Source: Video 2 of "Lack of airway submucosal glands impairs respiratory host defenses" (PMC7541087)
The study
The authors use CRISPR/Cas9 in pig zygotes to disrupt EDA (ectodysplasin), a gene that initiates gland development, aiming to obtain pigs without airway submucosal glands. They compare newborn EDA-KO and wild-type piglets to test what these glands do in airway defence, including mucus transport.

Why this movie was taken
It is the EDA-KO half of a pair; Video 1 is the wild-type counterpart. A piece of trachea was removed from a newborn EDA-KO piglet, pinned under warm buffered saline (37°C), and treated with methacholine (100 µM), a drug used to stimulate gland secretion. Fluorescent nanospheres added to the saline label mucus (red). The epithelial surface is seen by reflected light (grey/white); the bright white spot at the centre is reflected light, not a structure. Single confocal view, no clock. Recordings were made at 8-10 frames per second; Video 1 is stated to be real time, and this one was imaged the same way. Scale bar 100 µm.

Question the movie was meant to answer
What labelled mucus, if any, is seen on the surface of this trachea after stimulation, what form does it take, and does it move?

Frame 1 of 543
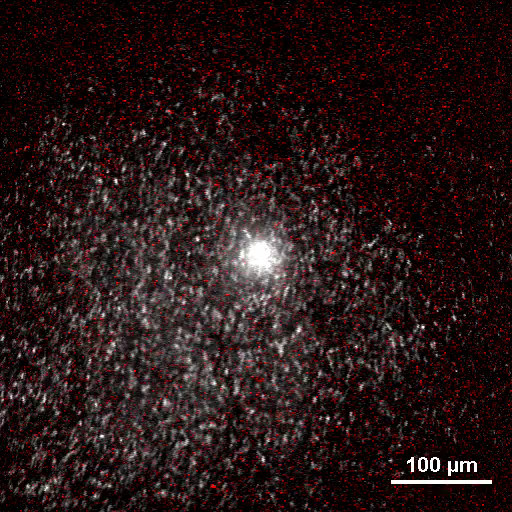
This is the living inner surface of a newborn pig trachea, a sheet of ciliated cells interspersed with mucin-secreting goblet cells. Normally, submucosal glands beneath it add liquid and mucus through ducts. In wild-type pig airways, gland mucus rich in MUC5B emerges as strands coated with goblet-cell MUC5AC (PMC5596833), and beating cilia sweep them toward the larynx. Methacholine activates muscarinic receptors and strongly drives gland secretion. Disrupting EDA is meant to stop glands from forming, so any mucus here should come mainly from surface goblet cells. These are not silent: in newborn piglet airways a cholinergic drug raised MUC5AC (PMC10022022), and goblet cells can release thin threads that gather into larger assemblies (PMC8620232). The test is whether that source alone makes mucus that nanospheres can label, in what form, and whether cilia carry it.

In this frame the epithelium lies in focus across the centre and lower left, its fine reflective grain probably arising from cilia and cell apices; the darker upper right is probably tissue curving out of the focal plane. Nanosphere signal appears only as tiny isolated specks, just as common over the dark area, so most are probably detector noise or unbound spheres. No labelled strand or sheet is evident. One still frame cannot show whether cilia are beating or mucus is moving.

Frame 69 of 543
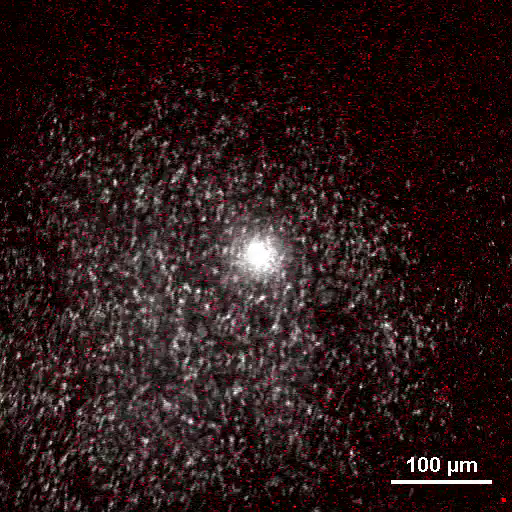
The cilia are probably carrying mucus here, but as small separate particles rather than strands. Several compact nanosphere-labelled clumps, about 10–13 µm or less, cross the epithelium and leave. The brightest passes the central reflection toward the darker, out-of-focus tissue, covering about 460 µm in nine captured images, and a fainter one takes a roughly parallel path over about 480 µm in ten. Each captured image is shown three or four times in this movie, so at the stated 8–10 images per second they travel at roughly 380–510 µm/s.

Such fast, shared travel is far too quick for diffusion. It fits coordinated ciliary beating, which propels both mucus and the overlying saline, although bath flow alone could also contribute. On piglet tracheas kept at an air interface, nanospheres move at only about 17 µm/s (PMC5596833), so these particles are probably suspended in flowing saline rather than dragged within a mucus layer. With gland formation disrupted, they are probably goblet-cell mucus; nanosphere aggregates or debris remain possible. By the current frame the surface is nearly clear apart from a tiny labelled spot at the field's edge, so clumps pass without visibly accumulating or tethering.

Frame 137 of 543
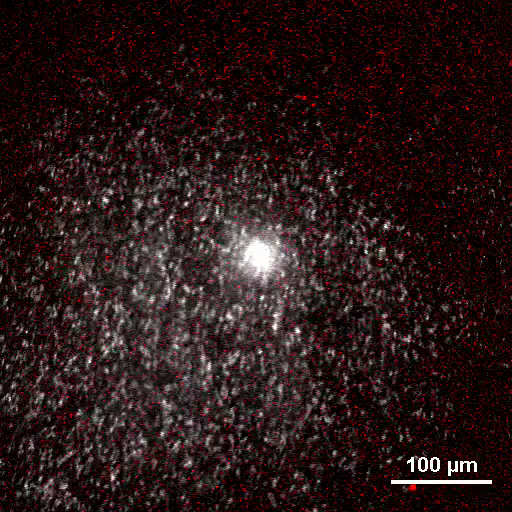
Transport carries on as before: the surface keeps clearing small, separate pieces of labelled mucus and shows no strand. The spot at the field's edge in the last note was a clump just entering. It runs almost straight along the tissue margin for about 290 µm in six captured images, roughly 390–485 µm/s. A few others follow in the same general region, one crossing about 450 µm in nine images, and a new clump is now entering near the scale bar.

Nothing stretches, but the pace is not perfectly free. A spot where the first clump should be sits at the field's very edge for three successive captured images, about a quarter of a second, before vanishing. The clump may have caught briefly on the tissue, though it is only half in view. In wild-type pigs, strands stay attached at gland ducts until cilia pull them free (PMC9060506); without glands, goblet-cell mucus probably releases more readily. The epithelium's reflective grain also keeps reshuffling, consistent with beating cilia, though speckle and noise contribute and this frame rate cannot resolve the beat. Bath flow remains a possible contributor.

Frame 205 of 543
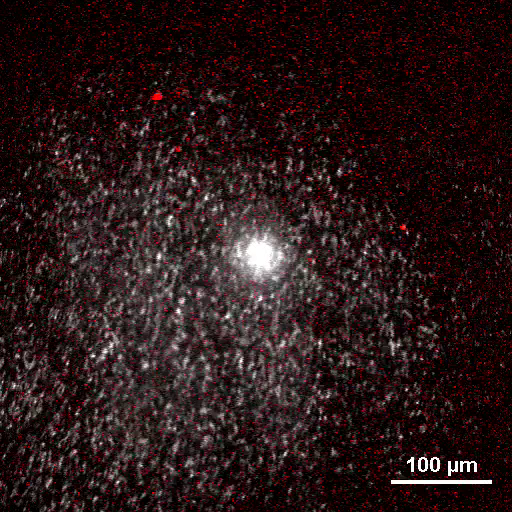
Transport now shows itself as one coordinated field: clumps of labelled mucus about 300 µm apart travel the same way at similar speeds. The clump that had just entered near the scale bar covers about 290 µm in six captured images (roughly 390–490 µm/s) along the tissue margin. On the other side of the central reflection, a brighter clump about 13 µm across runs nearly parallel, covering about 315 µm in seven (roughly 360–450 µm/s).

The brighter clump keeps its pace all the way to the out-of-focus edge, stepping about 40–50 µm from one captured image to the next with no sustained slowing. Nothing therefore holds it back, and the flow carrying it probably stays even along this strip. It stays compact, with no trailing strand to suggest a tether.

Such alignment fits cilia sharing a common beat direction, though a uniform bath current would look similar. Three separate clumps are now in view, but the surface shows no lasting build-up.

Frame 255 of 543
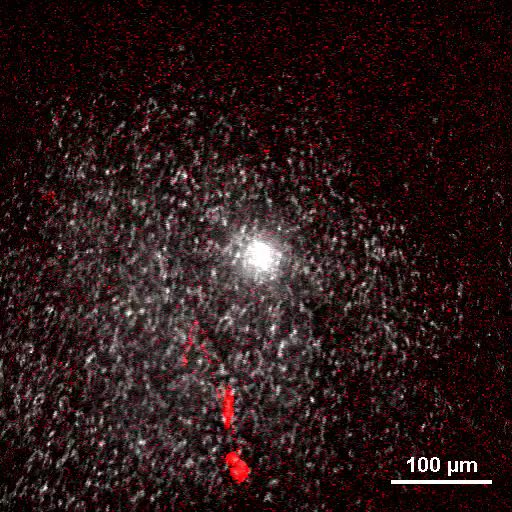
The surface now carries a larger, composite piece of mucus. The three small clumps leave at about 45–49 µm per captured image (roughly 360–490 µm/s) and the surface stays almost bare for about half a second. Then a train enters from the edge opposite their exit: a faint wishbone of threads leads, followed by a dense rod about 40 µm long and a rounded clump about 35 µm long, spanning roughly 160 µm in all.

The threads and rod advance together, about 60–65 µm across two captured images (roughly 240–325 µm/s), so thin, weakly labelled mucus probably links them. That is slower than the small clumps, perhaps because a larger mass meets more drag or rides closer to the cilia. Little stretching and no fixed end are visible, arguing against anchoring here.

Surface secretions probably aggregated upstream: in wild-type piglets, goblet-cell threads thinner than 2 µm gather into larger assemblies (PMC8620232). Nanospheres cannot identify the mucin, though, and residual gland mucus remains possible.

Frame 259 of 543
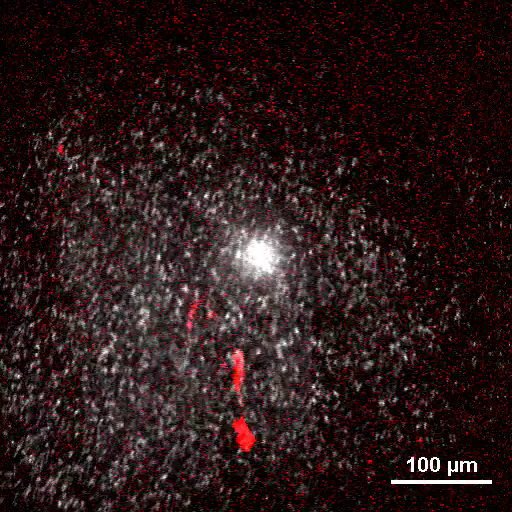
The cilia keep carrying this composite mucus as one travelling unit. The threads, rod and rear clump all shift about 30–40 µm the same way in one captured image, and the roughly 25 µm gap between rod and clump barely changes. A thin labelled tail now reaches back from the rod toward the clump, supporting a mucus link between them. A faint reflective line also trails from the leading thread, so some mucus probably binds too few nanospheres to label. The branch between threads and rod has become patchier, through bending, rolling out of focus or breaking.

The final two images look identical, so their lack of motion is a repeated frame rather than a stall. A small clump near the tissue margin covers about 45–50 µm over the same step, which hints that larger mucus travels somewhat slower. No anchor is visible.

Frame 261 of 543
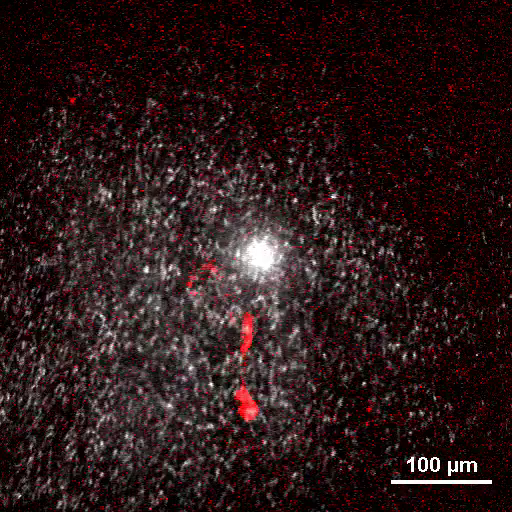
A thin labelled thread now spans nearly the whole gap between the rod and rear clump, the clearest sign so far that surface mucus can form a joined strand without normal gland development. The rod moves about 36–38 µm and the rear clump about 30 µm, so their centres draw apart from roughly 65 to 72 µm. The clear gap between them stays near 25 µm because the clump lengthens from about 36 to 40 µm and tapers into the thread. This suggests the rod is gently pulling on a viscoelastic mucin link. Because the clump still travels freely, drag on the heavier rear end probably accounts for the stretch better than an anchor.

The leading threads also advance about 35 µm while rearranging into a loose arch, so this thinner mucus is flexible.

A small clump near the tissue margin covers about 50 µm over the same interval, again outpacing the composite.

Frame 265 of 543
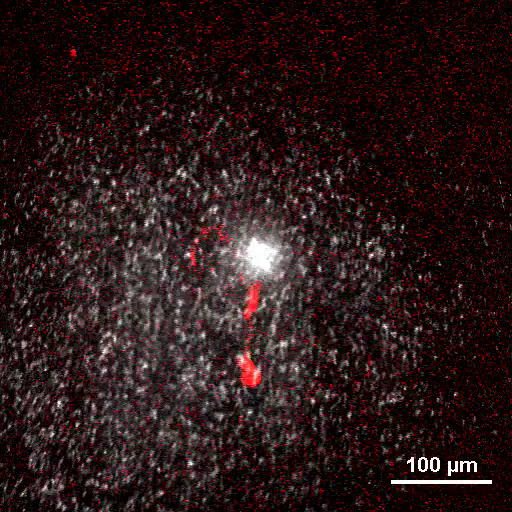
The mucus link between rod and rear clump is now holding rather than being drawn out. Both pieces advance about 30–33 µm and their centres stay about 72 µm apart. The clump ends more bluntly where it had tapered into the thread, shrinking back to about 35 µm, so the clear gap opens from about 26 to 35 µm and the thread across it has become patchier. The pull I read last time therefore did not continue; it may have been a brief stretch or simply the pieces turning. The rod tilts slightly as it travels, while the leading threads move about 30–35 µm and open into a wider arch, probably shaped by small local differences in flow.

The small clump at the far margin covers about 47 µm, and a faint one on the other side of the composite appears to match it. Faster particles on both sides make a locally slow patch of bath flow a less likely explanation, so the composite's lag more probably reflects its size or its height above the cilia. Its rear end still moves freely, with no sign of an anchor.

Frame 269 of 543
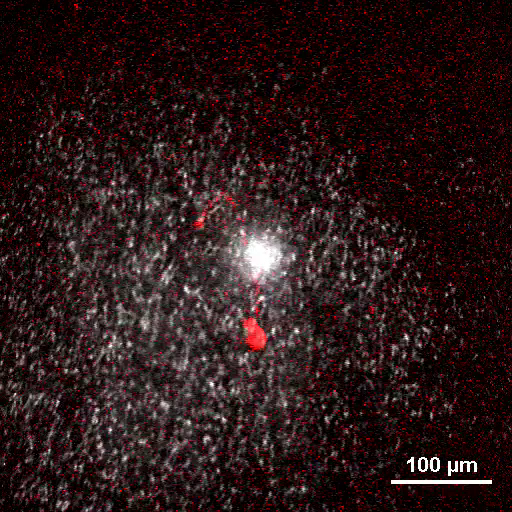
The composite mucus keeps travelling as one train, and its rear clump again shows no sign of a tether. The clump advances about 37 µm and keeps its roughly 33 µm length and its tilt, so it behaves as a cohesive gel. The rod has almost certainly passed beneath the central reflection, which hides it, rather than dissolved or detached: a patchy labelled thread still runs from the clump to the glare's edge, where the rod's rear end should lie. Whether that link stretched cannot be judged now.

The leading threads advance about 30–40 µm, and their trailing end draws into a brighter, compact knot. The thread probably folded or rolled into focus there, since so brief an interval leaves little time for more nanospheres to bind. The small margin clump, now leaving, moves about 45 µm, so its lead over the composite has narrowed. The last two images look identical, again a repeated frame rather than a pause.

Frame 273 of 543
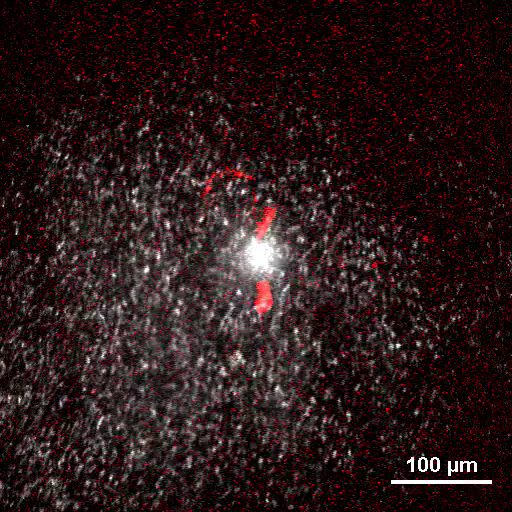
The rod re-emerges intact ahead of the rear clump, confirming that the central reflection had only hidden it and that the composite mucus is still travelling as one unit. The clump advances about 38 µm and swings from a tilted pose to lie along the direction of travel, as a freely carried gel would. The glare still covers the link and perhaps the rod's rear tip, so their gap is at most about 42 µm; any stretch since the earlier 34 µm is small.

Patchy labelled specks now run from the rod toward the leading threads, supporting a mucus connection at the front too. The arch moves about 27–31 µm and spreads from roughly 35 to 45 µm across. Its compact knot opens back into a thread, favouring a passing fold or focus change over nanosphere build-up.

Two faint specks near the margin, if matched correctly, cover about 45–50 µm, again outpacing the composite. The last two images look identical, so I infer no pause.

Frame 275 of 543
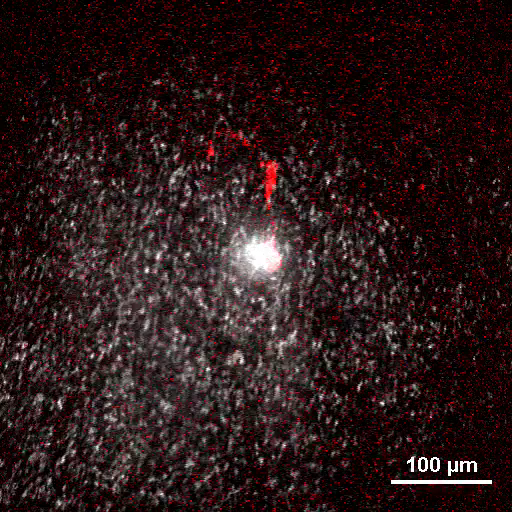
The composite mucus is still being carried as one unit, and its parts now follow more nearly in line. The rod advances about 46 µm and swings from a tilt to lie along the direction of travel. Its tapered tail points toward a faint labelled link to the rear clump. That clump, now only partly visible within the central reflection, advances about 42 µm, and the gap is about 30 µm at most, so the link has not been drawn out and nothing suggests an anchor.

The leading arch moves only about 35–40 µm, so the rod closes on it by roughly 10 µm. The arch fragments and fades, probably because its thin mucus is leaving focus where the tissue curves away, although real breakage is possible.

Two faint specks near the margin cover about 50 µm, so their lead over the heavier pieces has shrunk. This weakens my inference that size alone slows the composite; position in the flow probably matters too.

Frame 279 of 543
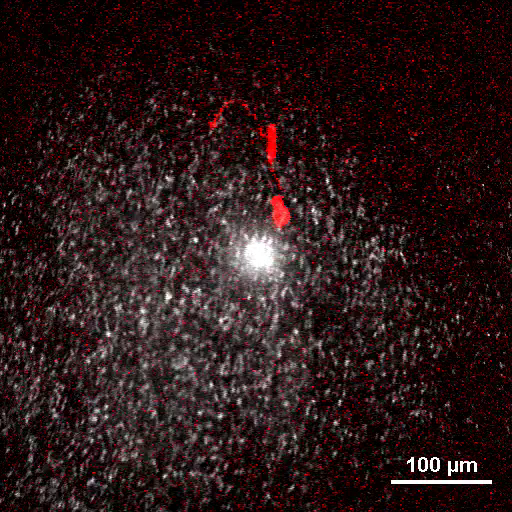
The composite mucus is still being carried as one unit, now with its rear link in full view. The rear clump has cleared the central reflection intact, still about 33 µm long and narrowing at the front toward the rod. A patchy labelled thread spans most of the roughly 32 µm gap. The rod advances about 36 µm; the clump, half hidden before, cannot be timed as closely, but since it was last seen clear of the glare its front has moved about 87 µm against the rod's 83 µm. The link is therefore carrying little extra stretch and again nothing suggests an anchor.

The leading arch has become a nearly continuous curved thread, so its earlier fragmentation was a passing loss of signal, probably from focus or rolling, and not breakage or a steady departure from focus as I suggested. It moves only about 30 µm, and the rod keeps closing on it. The front of the train is therefore being compressed, which a limp mucin thread could accommodate by bowing. Why the thread lags is unclear; it may ride in slower liquid or follow the curving tissue.

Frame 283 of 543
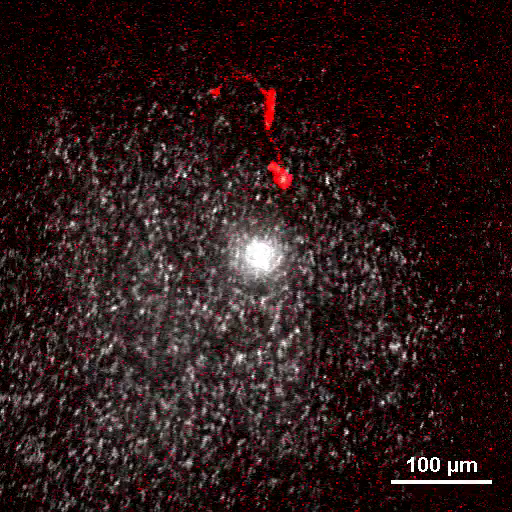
The composite mucus now reads as one nearly continuous strand from front to back. The leading arch runs almost to the rod's front, where a short labelled hook meets it, strengthening the case that mucus links them rather than that they merely travel together. The rod advances about 35 µm and the rear clump about 36 µm, and their centres stay about 69 µm apart, so the rear link bears little extra stretch and again nothing suggests an anchor. The clump tilts once more without elongating, as a freely carried gel would, and this turn alone trims the clear gap from about 31 to 26 µm.

The arch's crest moves only about 27–29 µm, but its free end covers about 32–34 µm, nearly matching the rod. My last note was therefore too broad: mainly the crest lags, and the arch is flattening slightly. Slower liquid ahead could do this, but so could tissue curving away and shortening the apparent path. The free end looks compact again and the limb beside it fades, probably from folding or focus.

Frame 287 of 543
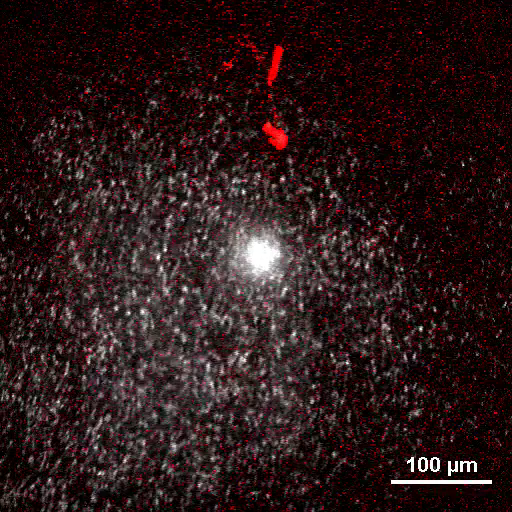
The rod is now overtaking the mucus threads that led it, so the front of the train is folding rather than moving as a straight strand. The rod advances about 42 µm and its front tilts past the arch's near limb, while the arch's crest covers about 31–35 µm and its free end about 28 µm. The arch grows narrower and a little taller, reversing the flattening and lagging crest I described last time, as a limp thread in uneven flow could.

The labelled hook joining arch to rod is no longer visible, leaving a gap of roughly 10 µm. That weakens my "nearly continuous strand" reading: the join may have been mere overlap, may have broken, or may now be too faint or out of focus.

At the rear, the clump moves about 39 µm and the clear gap widens from about 26 to 36 µm. The centres of rod and clump part by only about 3 µm while the clump swings further across the direction of travel, so this is mostly reorientation, with slight stretch at most; the clump moves freely, so no anchor is evident. The last two images look identical, so no pause is implied.

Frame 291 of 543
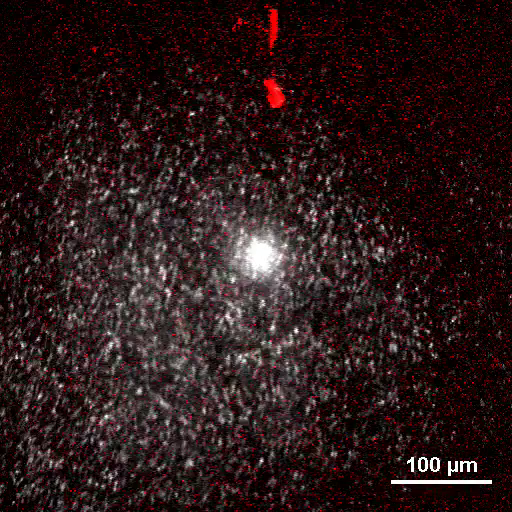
The space between rod and rear clump has shortened again, so last time's widening was temporary and did not begin a break or tethering. The clump advances about 42 µm against the rod's 36–38 µm, narrowing the clear gap from about 36 to 30 µm and bringing their centres from about 72 to 67 µm apart. The rod itself is no shorter, so tissue curving away is unlikely to explain this alone. An elastic mucin link could have recoiled, but the thread is now too faint to tell recoil from slackening while the clump catches up. Both pieces swing closer to the direction of travel, as freely carried gel would, and that turning accounts for part of the change.

The leading threads' free end advances about 40 µm, and faint labelled fragments run sideways from it to the rod. This makes mucus contact at the front more plausible again, though overlap remains possible. The arch's crest is no longer evident, probably having left the field or focus.

No labelled mucus is evident behind the train, so nothing visible stays attached. The last two images look identical, implying no pause.

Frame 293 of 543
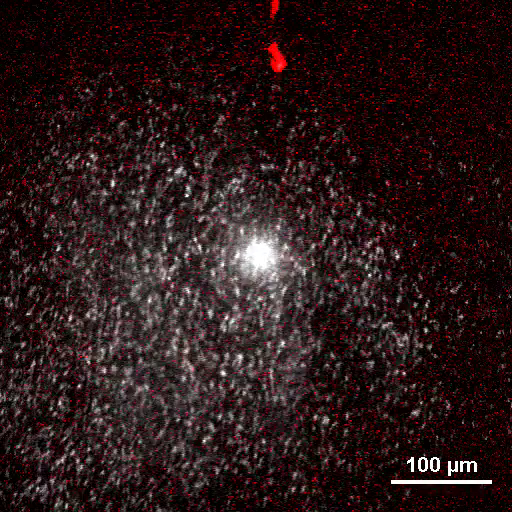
Surface transport is carrying the composite mucus out of view, its rear clump still following the rod without being held back. The leading threads and the front of the rod have left the field. The clump advances about 36 µm and the rod's tapered tail about 31–35 µm, so their gap stays short, at roughly 24–28 µm. That small difference is within what the faint tail lets me measure, so it does not show further recoil. The earlier shortening has at least not reversed, which means the rear link is not under growing tension.

No labelled thread is now clear in the gap, so continued attachment is inferred from the shared path. The link may be slack, thinly labelled or out of focus. The clump keeps its roughly 30 µm length and tilt, as a cohesive gel would.

The epithelium behind shows no labelled residue, so cilia, perhaps helped by bath flow, appear to clear even this larger aggregate without normal gland development.

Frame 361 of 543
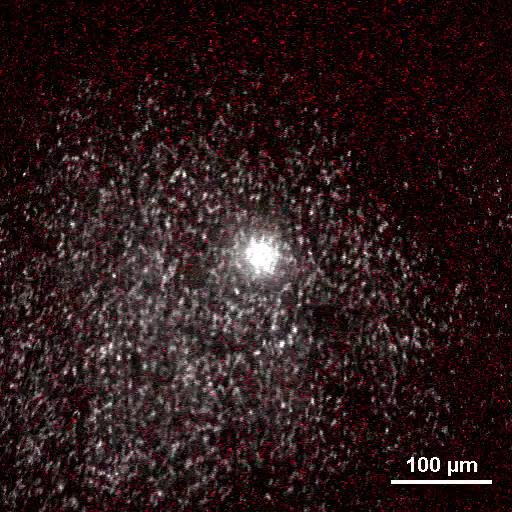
The surface has cleared the composite and returned to carrying small, scattered pieces of mucus, so that large aggregate was an intermittent arrival, not the start of a lasting layer. One compact clump about 10 µm across enters from upstream, skirts the central reflection and leaves, covering about 490 µm in ten captured images (roughly 390–490 µm/s). A second runs parallel along the tissue margin, about 415 µm in eight (roughly 415–520 µm/s). Their steady pace and nearly straight paths suggest even propulsion by cilia across the field, though a uniform bath current would look similar.

The composite's rear clump covered about 410 µm in 11 captured images on a neighbouring path, about 300–370 µm/s. The small clumps are thus some 30–40% faster, which leaves a modest effect of size or height above the cilia.

No labelled strand or residue remains afterward. Delivery is therefore sparse and clearance effective here, probably because goblet cells upstream release mucus in small, irregular amounts, although unlabelled mucus would be missed.

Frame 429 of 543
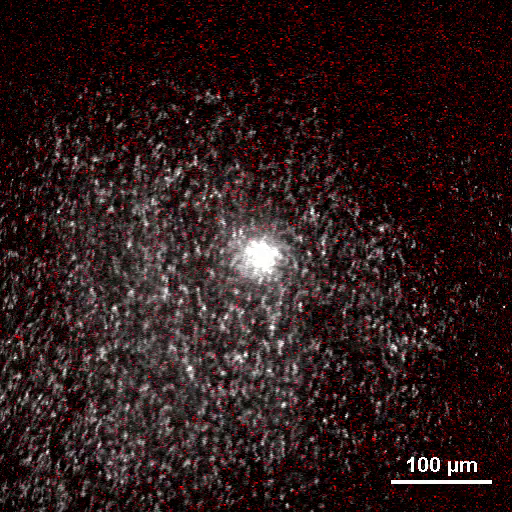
The epithelium is in a quiet spell: almost no labelled mucus arrives during these roughly two seconds, and nothing collects on it. A clump moving at the earlier pace crosses the field in about one second, so one as bright as before should have been noticed. Only a few faint nanosphere specks appear, including one now at the upstream side.

Transport has not stopped. Two faint specks on opposite sides of the central reflection can be followed in the usual direction at about 50 µm per captured image (roughly 400–500 µm/s), as fast as the earlier small clumps. The reflective grain also keeps reshuffling, which fits continued ciliary beating, although noise contributes. The bareness therefore reflects little mucus arriving rather than cilia or bath flow stopping.

This supports my view that delivery is sparse and irregular, as expected if scattered goblet cells are the main source and glands are not feeding strands onto the surface despite methacholine. A gap this short could also be chance, and unlabelled mucus, or strands outside this small area, would be missed.

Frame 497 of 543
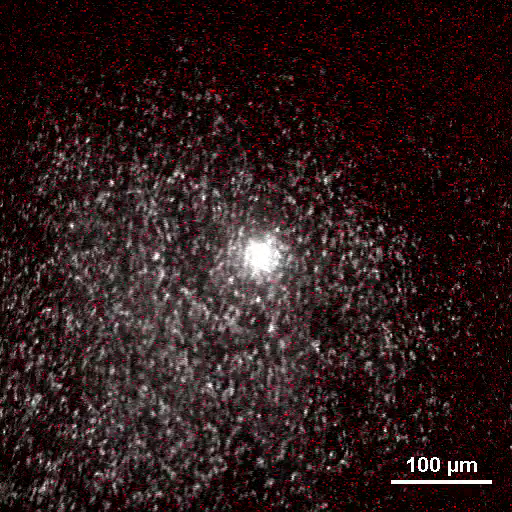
The surface is again receiving a thin supply of small, separate pieces of labelled mucus, so the quiet spell was a gap in delivery and not arrested transport. One compact clump passes beside the central reflection while another enters from upstream. Later, small ones lie over the dark, out-of-focus tissue downstream, and by the current frame all have gone, leaving at most a faint speck.

The clump near the reflection does not travel evenly. It enters at about 46 µm per captured image, slows beside the reflection, almost halts for one image, then jumps about 54 µm and goes on at about 37 µm per image (roughly 300–370 µm/s), no faster than the composite. The clump entering meanwhile keeps moving about 46–51 µm per image, so the halt is local: the mucus probably caught on cilia or a neighbouring secretion for about a tenth of a second and came free. A small clump can thus be slow, which weakens my suggestion that larger mucus travels slower because of its size; height above the cilia or local contact probably matters as much.

No strand, lasting anchor or residue appears, which fits sparse goblet-cell release with continued clearance by cilia, perhaps aided by bath flow.

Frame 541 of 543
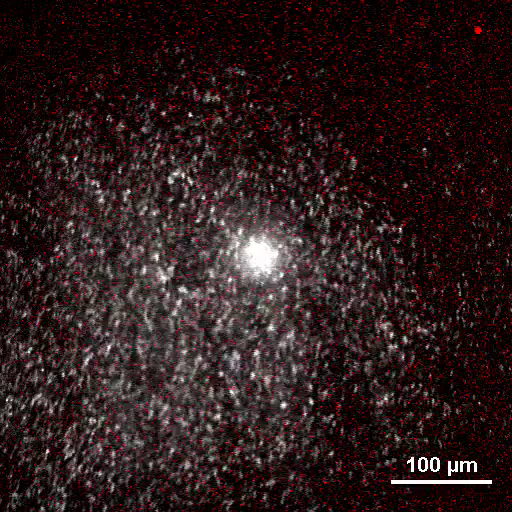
The surface ends as it began, nearly bare, with one small labelled clump riding through freely and leaving nothing behind. The clump, about 10 µm across, enters near the scale bar and covers about 465 µm in ten captured images (roughly 370–465 µm/s). Its steps lengthen from about 38 to 52 µm per image as it moves along the margin into the dark, out-of-focus tissue. A second, smaller piece follows and is soon lost.

The clump stays sharp where the epithelium is not, so it may be suspended in liquid above tissue that falls away. Speeding up there would fit a clump rising clear of the cilia into freer flow, driven by a current from cilia, the bath or both.

Overall, this gland-disrupted surface mostly shows sparse pieces with no lasting tether, and one stranded composite. That fits limited goblet-cell release, but comparison with wild type must show what glands add.

